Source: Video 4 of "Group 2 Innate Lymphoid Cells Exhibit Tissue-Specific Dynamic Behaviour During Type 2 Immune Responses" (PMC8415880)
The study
The authors use intravital microscopy in anaesthetised CD2-GFP/IL-13-tdTomato double reporter mice to film ILC2s and T cells in lymphoid organs and gut, at baseline and after helminth infection or helminth egg injection.

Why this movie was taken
It shows the control condition in a skin-draining lymph node. The surgically exposed popliteal lymph node was imaged 1 day after PBS was injected into the hock on that side (the opposite hock received Schistosoma mansoni eggs). Green is CD2-GFP (T cells); red is IL-13-tdTomato. Red cells without green are identified as ILC2s; a cell with both would be a Th2 cell. A single 3D-rendered volume is shown in a white outline box, depth 30 µm. Scale bar 20 µm. Z stacks were taken every 40 s or less; playback is stated as 3 fps. The printed clock reads 00:10:40 in the first usable frame and 00:23:20 in the last (h:min:s); the file contains many repeated frames.

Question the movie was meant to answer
How do red and green cells behave relative to one another in a control lymph node, and is there any contact between them?

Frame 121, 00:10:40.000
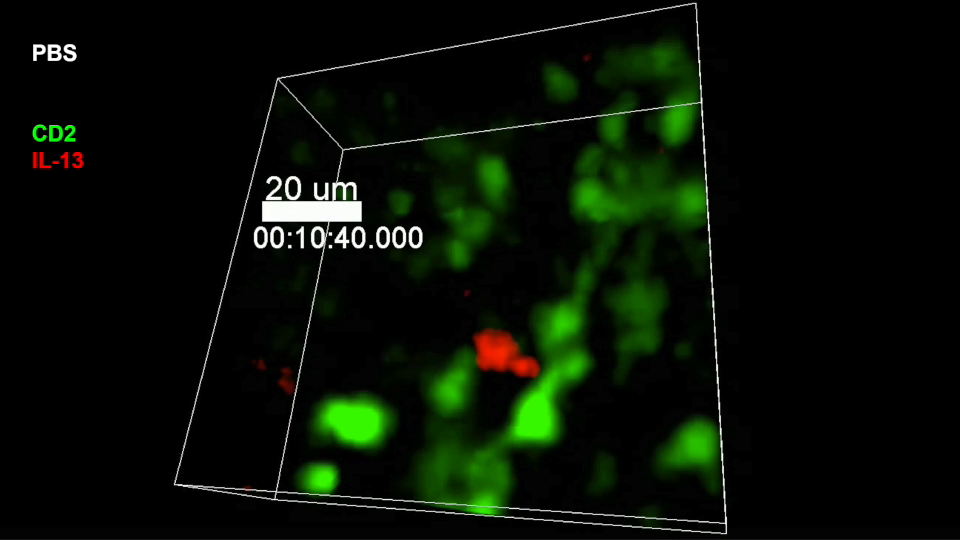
A skin-draining lymph node brings lymphocytes together so that T cells can sample antigen arriving in lymph from tissue such as the hock. In other lymph nodes, T cells crawl rapidly along the stromal network, averaging more than 10 µm per minute (PMC4865483), pausing on antigen-bearing dendritic cells. ILC2s are much rarer; they lack antigen receptors and respond to tissue alarm cytokines such as IL-33, and work elsewhere shows they can help T cells through cytokines, OX40L (PMC6015114) or MHC class II (PMC4148706). Here PBS supplies no helminth antigen, so the movie tests how the two populations meet without egg stimulation, although injection and surgery could still cause mild disturbance.

At this moment one cell is clearly reporting IL-13 expression without detectable CD2-GFP, which identifies it as an ILC2 rather than a Th2 cell. It is polarised, with a body roughly 10 µm across and a smaller lobe extending toward a chain of CD2-GFP T cells. That lobe could be a leading edge, a trailing uropod or a probing process; one frame cannot say which. Its tip lies very close to the T cells, but the rendered view does not establish membrane contact. T cells surround it at varied brightness, probably reflecting depth as well as reporter level, and some are elongated, as crawling lymphocytes often are.

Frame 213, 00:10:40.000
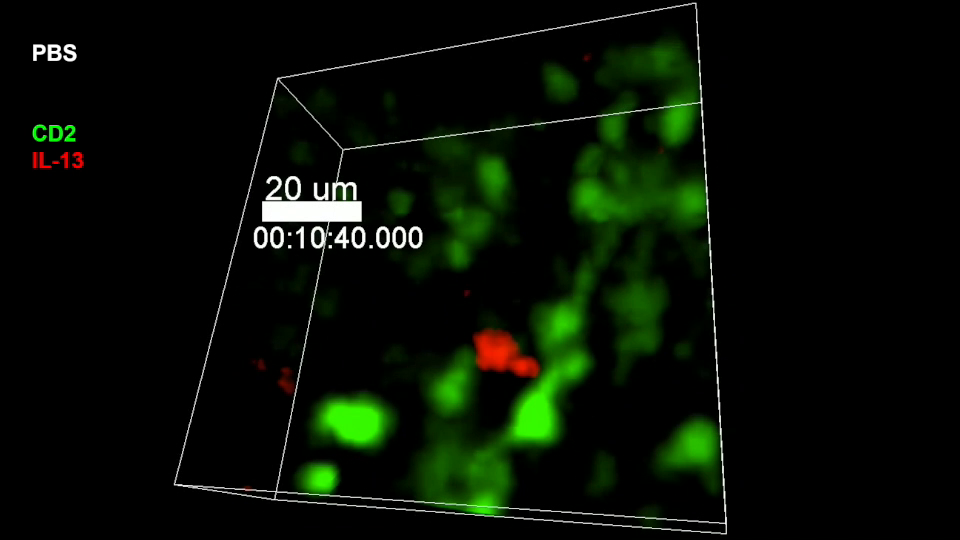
No biological time has passed: the clock still reads 00:10:40 and every cell is unchanged, so this pause cannot show whether the ILC2 or the T cells are moving or arrested. The authors use it to mark the place where the ILC2's smaller lobe meets the chain of CD2-GFP T cells, their candidate site of interaction.

The lobe's tip lies against the narrow stretch of that chain, with no resolvable gap in this view, while the ILC2 body stays apart. If the membranes do touch, only a small part of the ILC2 surface is engaged, as in a probing or passing contact. Chance proximity in a crowded node, or overlap at different depths, would look the same. Later time points should help: a brief touch would suggest scanning, whereas a tip that stays with the same T cell as both cells move would suggest adhesion.

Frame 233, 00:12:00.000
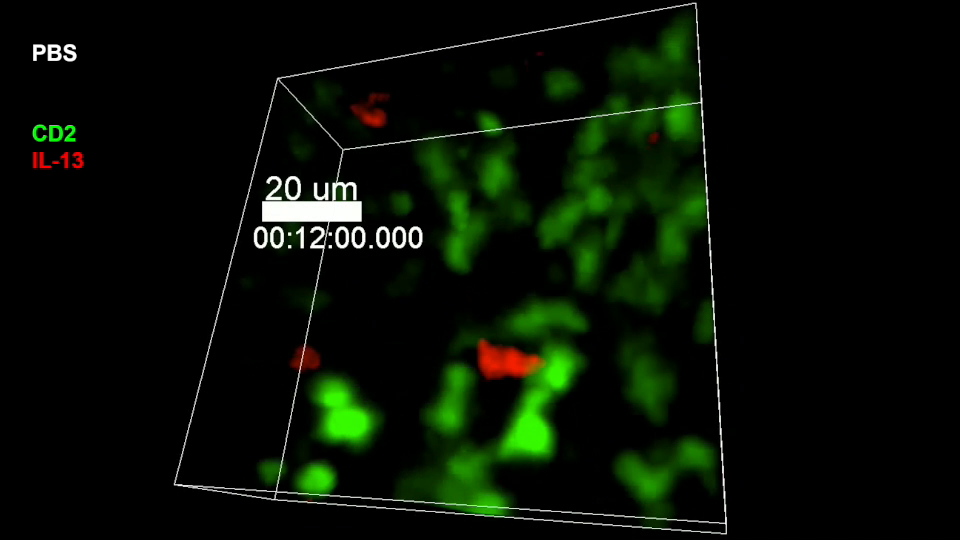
The ILC2 holds its place while keeping its narrow end against the same T-cell chain for 80 s, so this is more than a single-time-point coincidence. Its body shifts only about 2 µm, yet the cell remodels: the lobe first lengthens, then the constriction behind it fills and the cell becomes a wedge tapering to the chain. Actin-driven protrusion probably powers this, so the cell looks anchored but active.

On the T-cell side, the bright triangular body barely moves, while the part of the chain at the ILC2 tip swells into a bright bulb. That could be cytoplasm pushed into a protrusion, or a second T cell arriving. The signals now overlap at the tip only, which favours close apposition without proving membrane contact. Dimmer T cells nearby reshape and rearrange, so the tissue is not globally arrested.

Another CD2-GFP-negative, IL-13-positive object appears near the far edge, probably by moving into the imaged depth, since tdTomato takes far longer to mature.

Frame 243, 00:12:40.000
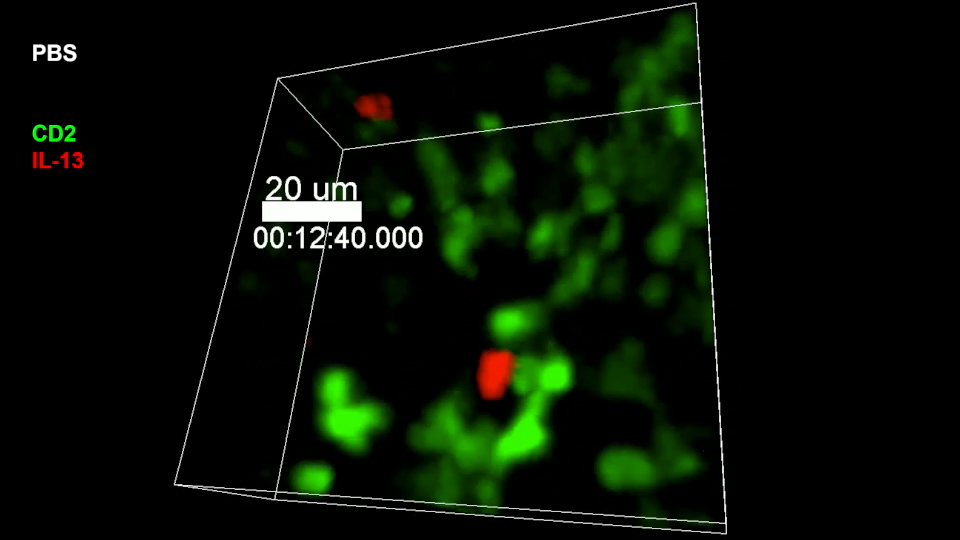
The ILC2 withdraws the narrow end that had reached the bright T-cell bulb and becomes a compact block, about 6 by 10 µm. Its tip-side edge pulls back roughly 5 µm in 40 s while its far edge hardly moves, so this is mainly retraction, probably driven by actomyosin contraction, rather than migration away. Rotation of the cell in depth could exaggerate the shortening.

The bright bulb stays put and rounds up, and a dimmer CD2-GFP lobe now lies between it and the ILC2. This could be a T-cell protrusion or a separate T cell, newly arrived or previously hidden by the ILC2. The ILC2 borders this lobe, so apposition persists but with a different part of the T-cell cluster, which weakens the idea of a fixed anchor and fits probing better. The elongated T cell beside the ILC2 also becomes compact and brighter, close to its flank.

Elsewhere, an IL-13-positive object at the near side edge disappears, probably by leaving the imaged volume, as tdTomato would not decay this fast.

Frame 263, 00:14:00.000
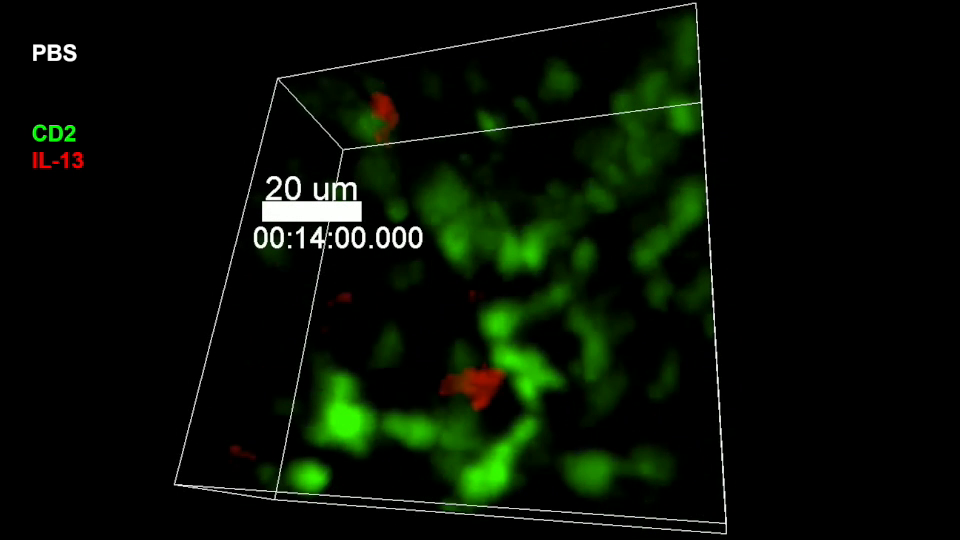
The ILC2 switches from withdrawal to spreading, putting out a process away from the T-cell cluster while its other end stays against it. After narrowing further, its far side extends about 7 µm within 40 s, but its tip-side edge retreats only about 2 µm. It is probably re-polarising through actin-driven protrusion; whether this starts departure or is another probe is unclear. Its dimmer signal more likely reflects thinning or a change in depth than reporter loss. Partway through, a small IL-13-positive speck, under 2 µm across, overlies the T-cell cluster a few micrometres from the ILC2 and is then lost; it could be a fragment, a thin process or stray signal.

The T-cell chain is meanwhile coming apart. The bright triangular T cell moves its body roughly 10 µm away in 80 s, within the crawling range of lymph-node T cells, leaving a tapered process that looks like a trailing uropod. The bulb and dimmer lobe merge into one irregular shape, now joined to the chain by only a faint neck, favouring separate cells over one long protrusion. The ILC2 remains beside this shape rather than following the departing cell, consistent with local, shifting apposition, though membrane contact remains unproven.

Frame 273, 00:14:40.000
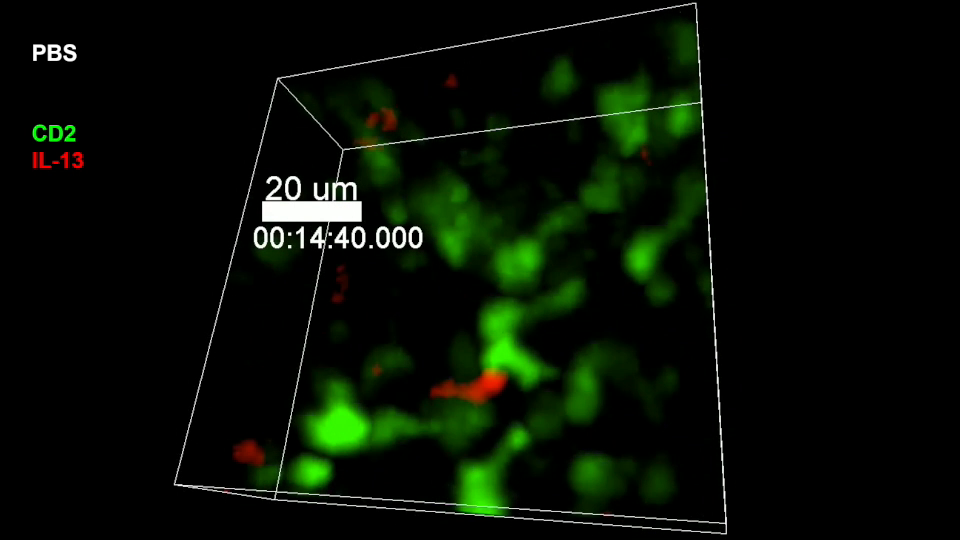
The ILC2 re-engages the T-cell cluster rather than leaving it, which weakens the departure option raised at 14:00. It draws in its lower prong and narrows to a rod about 15 µm long, with most of its IL-13 reporter signal in a blunt end against the bright T cell. That end advances less than 1 µm, while the thin opposite process lengthens about 2 µm, so this is remodelling in place. The process could be a uropod or a probe. The brighter signal fits cytoplasm gathering at that end or a change in depth; new tdTomato would be too slow.

The T cell also reshapes, drawing in the limb that pointed toward the departing cell and gathering its body beside the ILC2, but it stays angular, with one limb still extended. Signals overlap slightly at their border, supporting renewed apposition but not proving membrane contact. The departing T cell moves to the volume's edge, dragging a knobbed tail, and a clear gap now shows it was a separate cell.

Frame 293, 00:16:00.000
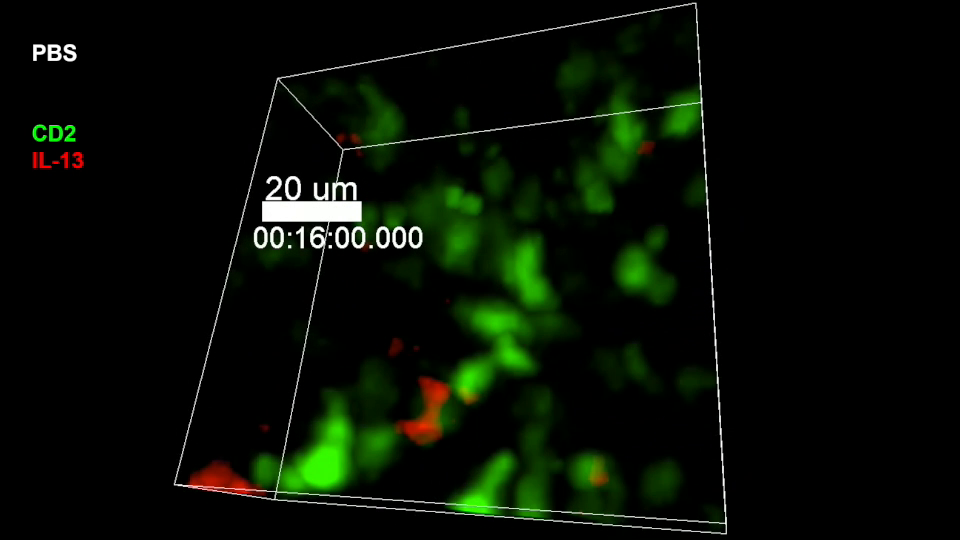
The ILC2 now shifts its body away from the T-cell cluster, about 10 µm in 80 s, faster in the first 40 s. This revives the departure option that the 14:40 note weakened. The thin process was probably a forming front rather than a uropod, since the body moved toward its side. The cell becomes two lobes joined by a waist, as when a motile cell squeezes through tight space, and a dim T cell lies beside or behind that waist.

Separation looks incomplete. A thin IL-13-positive strand first links the ILC2 to a small patch at the T cell's edge. The strand then disappears, while the patch overlaps a bulb the T cell has pushed several micrometres toward the ILC2. A retained adhesive tail would fit, as would membrane transfer, a tether too thin to detect or an unrelated fragment. The T cell's extension suggests it contributes to keeping them close, though crowding could guide both.

Another IL-13-positive object enlarges at the near corner, probably entering the volume. A smaller one now overlies a dim T cell elsewhere near the volume's edge; it carries both signals, so a Th2 cell, contact or overlap in depth are all possible.

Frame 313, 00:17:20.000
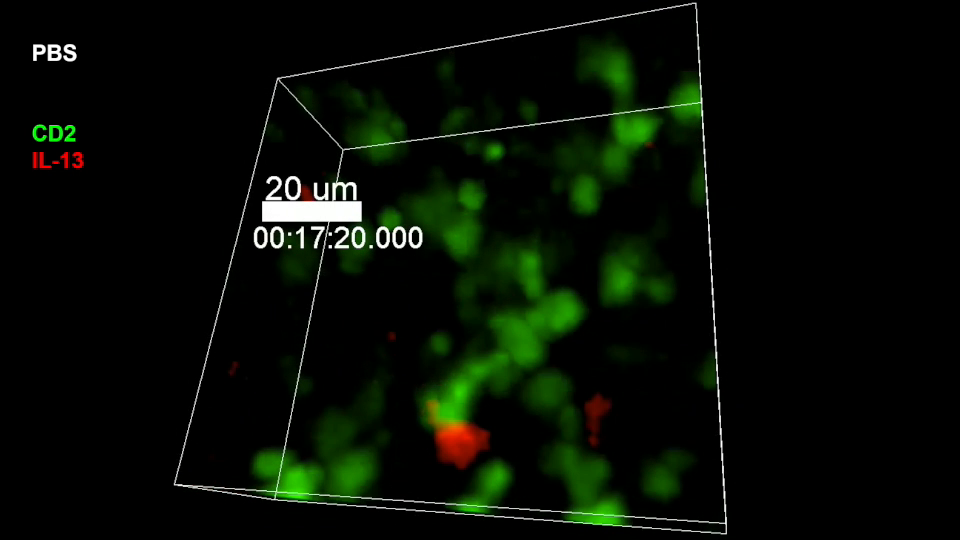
The ILC2 and the T cell close the gap between them, so the separation at 16:00 was not a clean departure. In the first 40 s the ILC2 gathers its two lobes into a broad block while the T cell stretches into a rod reaching it. The ILC2 then rounds up and shifts again, about 10 µm in total over 80 s, and the T-cell tip keeps pace, leaving a thinner process behind. Tissue drift does not explain this, because the surrounding T cells show no shared shift. This coordinated movement supports adhesion or active following better than chance crowding, though a shared stromal path could also guide both.

The ILC2 now meets the T-cell tip along a broader front, with a small arm along its flank, as in an adhesive contact. Overlap at this border still cannot prove membrane contact. The isolated patch is no longer distinguishable; it may have rejoined the ILC2, which weakens the case for lasting membrane transfer.

The IL-13-positive object on the dim T cell keeps its mixed signal at first, then an object lies about 10 µm away with almost no CD2-GFP. If it is the same one, it was a separate cell or fragment rather than a Th2 cell. The near-corner object disappears, probably by leaving the volume.

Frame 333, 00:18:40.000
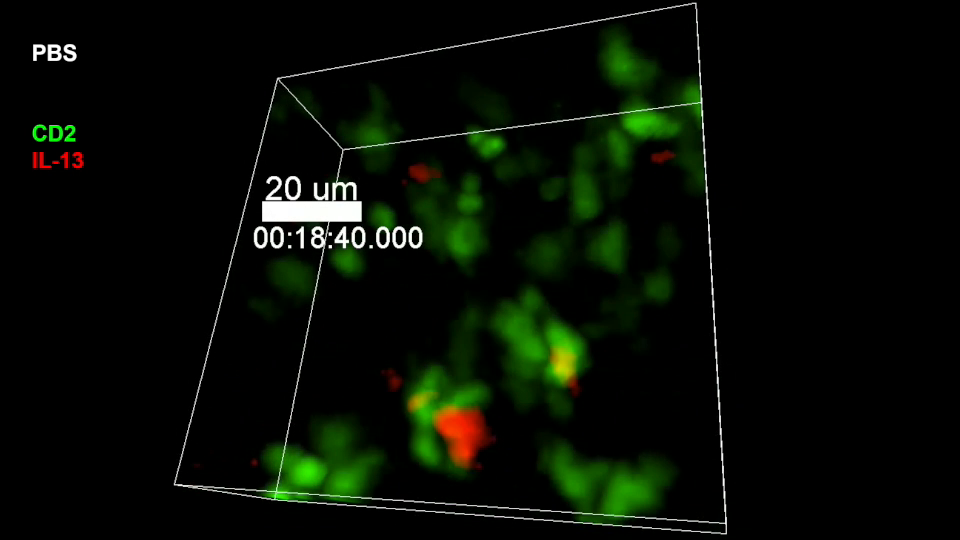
The ILC2 stops travelling, and CD2-GFP T-cell signal spreads around it, turning a tip-on meeting into a broader embrace. Its body shifts only about 2 µm over 80 s while it lengthens and broadens again. The T-cell rod parts from the rest of the chain in the first 40 s. T-cell lobes then line the ILC2's top and one flank; they could belong to one spreading cell or several. Adhesion would explain this wrapping, but depth overlap remains possible.

The ILC2's small flank arm is lost in the first 40 s, leaving only a speck on the T cell; an IL-13-positive patch then overlies the T cell's outer edge, about 4 µm from where the arm had been. It could be a piece of that arm, its tip joined by a thin hidden tether, transferred membrane or an unrelated fragment. It is unlikely to be the 16:00 patch, which lay on the T cell's opposite side.

Nearby, a second IL-13-positive object, perhaps part of another ILC2, moves about 12 µm as a bright T cell advances about 7 µm, until their signals overlap. The object lacked CD2-GFP at 17:20 and 18:00, so this dual signal reflects apposition or overlap in depth, not a Th2 cell. Their convergence could be attraction or a crossing of paths.

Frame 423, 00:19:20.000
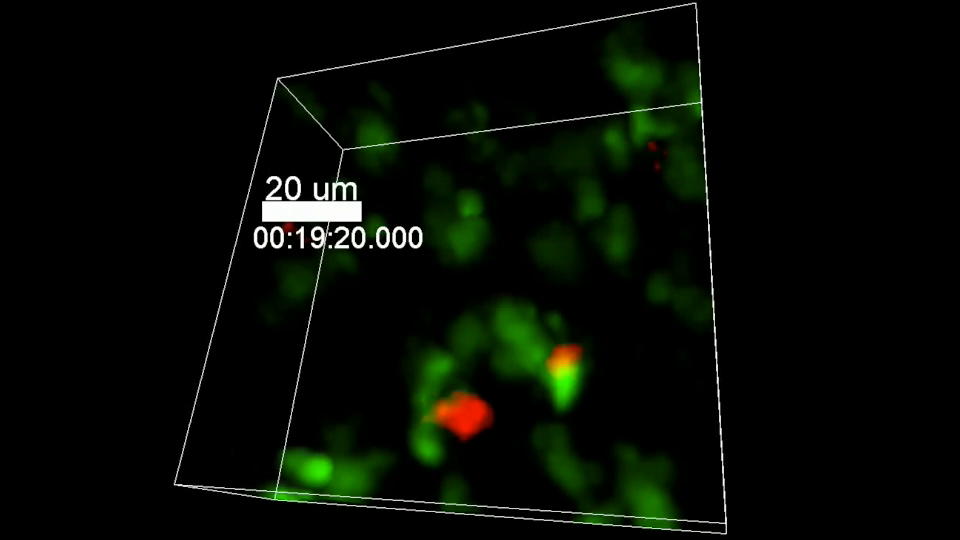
The ILC2 pulls in and keeps its hold on the T cell through a narrower contact, so the embrace at 18:40 was brief. Within 40 s its free end retracts about 6 µm, probably by actomyosin contraction. The cell becomes a compact body about 10 µm across, with a tapered tip against the T-cell flank, where the authors mark contact. The CD2-GFP lobe over its top disappears, leaving T-cell signal along one side as a curved rod, or two cells end to end, pinched where the tip meets it. Apposition persists despite this reshaping, which favours adhesion.

The outer IL-13-positive patch is no longer separate; a faint strand crosses the pinch from the ILC2 tip. This favours a tether over lasting transfer, though overlap in depth could mimic it.

At the second pair, CD2-GFP signal shifts about 10 µm to the opposite side of the IL-13-positive object, which barely moves. The T cell probably slid past while staying apposed; their now largely separate signals support two objects rather than a Th2 cell.

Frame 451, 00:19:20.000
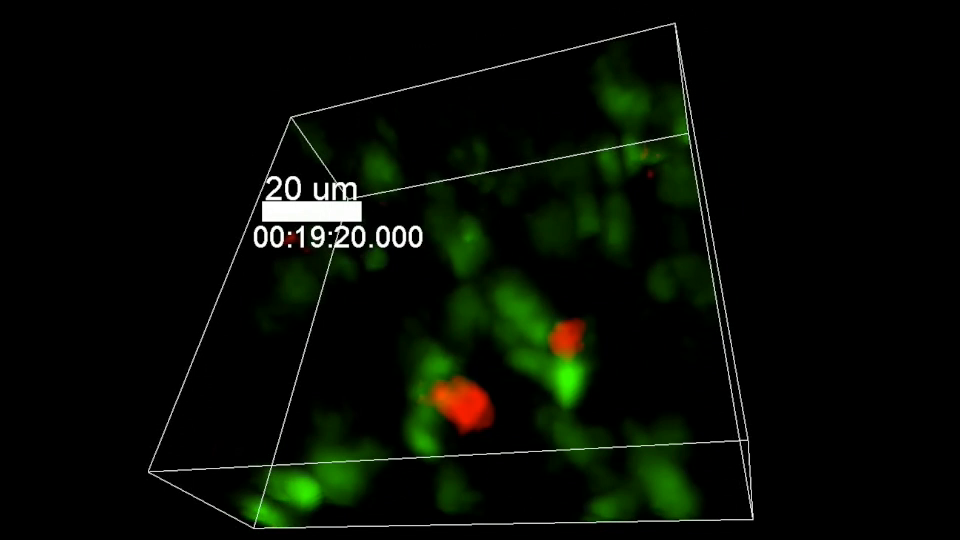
No biological time passes: the clock stays at 00:19:20 while the authors tilt the volume, so the cells' changed outlines are not movement. The new angle tests whether the ILC2 and T cell only seemed to touch because one lay above the other. They keep nearly the same alignment as the view tilts, and the ILC2's tapered side still abuts the T-cell flank. This places them at similar depth and strengthens the case for true apposition, although a gap below the optical resolution would still be hidden. The strand crossing the T cell becomes shorter and less distinct, so the tether remains tentative.

At the second pair, the mixed signal resolves into an IL-13-positive object bordering a CD2-GFP T cell. Their earlier overlap therefore came largely from depth, supporting two neighbours rather than a Th2 cell. The T-cell mass beside them now shows two roughly parallel limbs, one reaching the bright T cell, so it may contain more than one cell.

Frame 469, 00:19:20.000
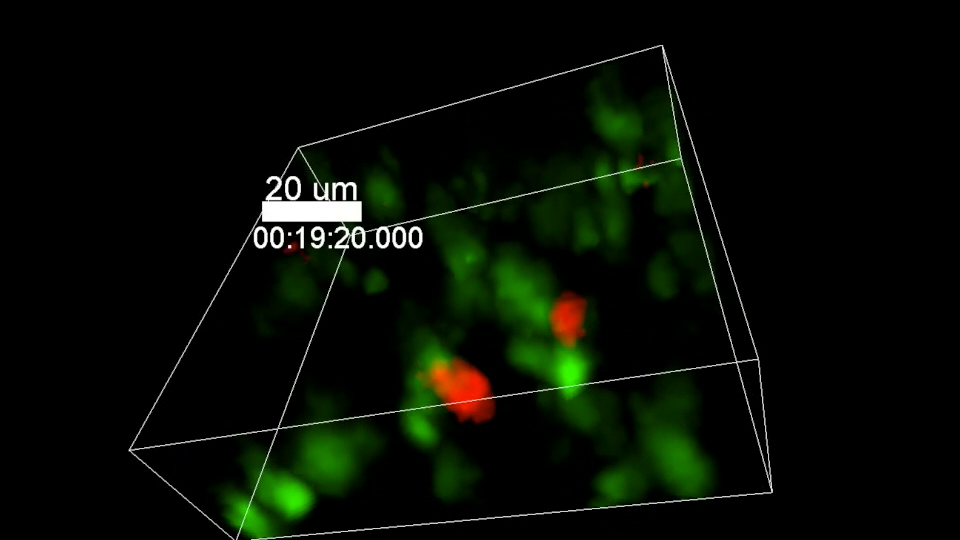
No biological time passes, since the clock holds at 00:19:20 and the authors keep tilting the volume, so no cell has moved. The ILC2 still borders the T cell's flank from this steeper angle, which further supports close apposition. Mixed signal gathers where the ILC2's tapered side crosses the T cell's upper swelling. Before the tilt that swelling stood about 9 µm from the tip, so much of the mixing is now overlap along the line of sight and does not mark the interface. The rest of the ILC2 stays free of CD2-GFP, so a Th2 cell remains unlikely. The faint strand beyond the tip gains no clarity, leaving a tether unproven.

At the second pair, the IL-13-positive object and bright T cell move apart in projection, their centres going from about 8 to 11 µm, yet their edges still meet. They are probably stacked in depth, with any contact at one end only. By contrast, two T cells near the volume's corner that had overlapped now separate more clearly, showing how projection can imitate contact. The tilt cannot show signalling or exclude a gap below resolution.

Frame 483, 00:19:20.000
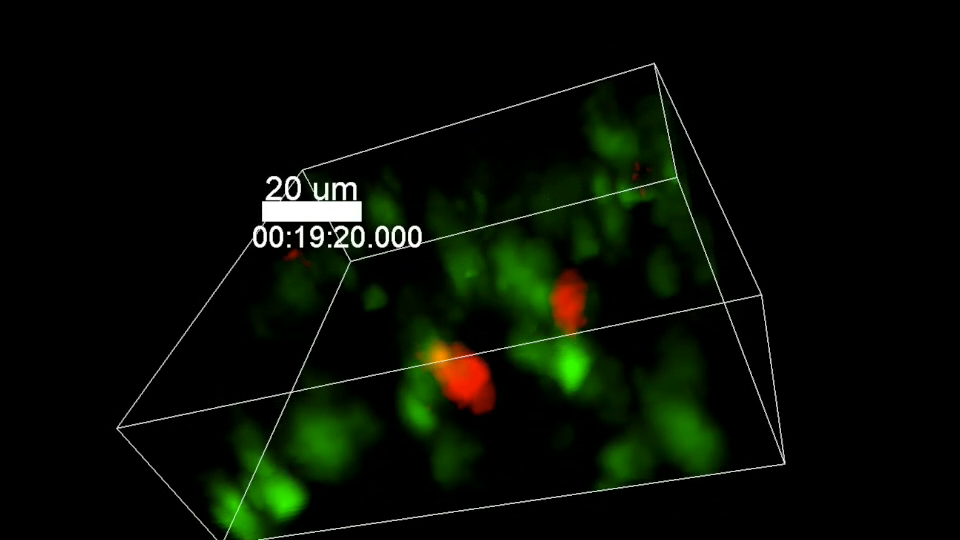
The clock still holds at 00:19:20, so neither cell has moved; the authors are only turning the volume further. The ILC2 still borders the T cell in this more side-on view, as expected of neighbours at similar depth. The mixed signal gathers into a compact patch at the ILC2's tapered end, but that is where the T cell's upper swelling now crosses it in the line of sight. The swelling and the tip were clearly apart before the tilt, so the patch is mainly overlap and should not be read as a contact site, fusion, transfer or signalling. The ILC2 body remains free of CD2-GFP.

At the second pair, the IL-13-positive object looks longer and its centre lies farther from the bright T cell's, about 12 to 13 µm rather than 11, while their facing edges stay close. The ILC2 also looks longer, about 16 µm rather than 12 before the tilt. Neither change should be read as polarisation, because the view now includes each cell's depth and optical blur along depth stretches cells; blur can also bridge small gaps. Contact at the second pair therefore remains less certain than at the first.

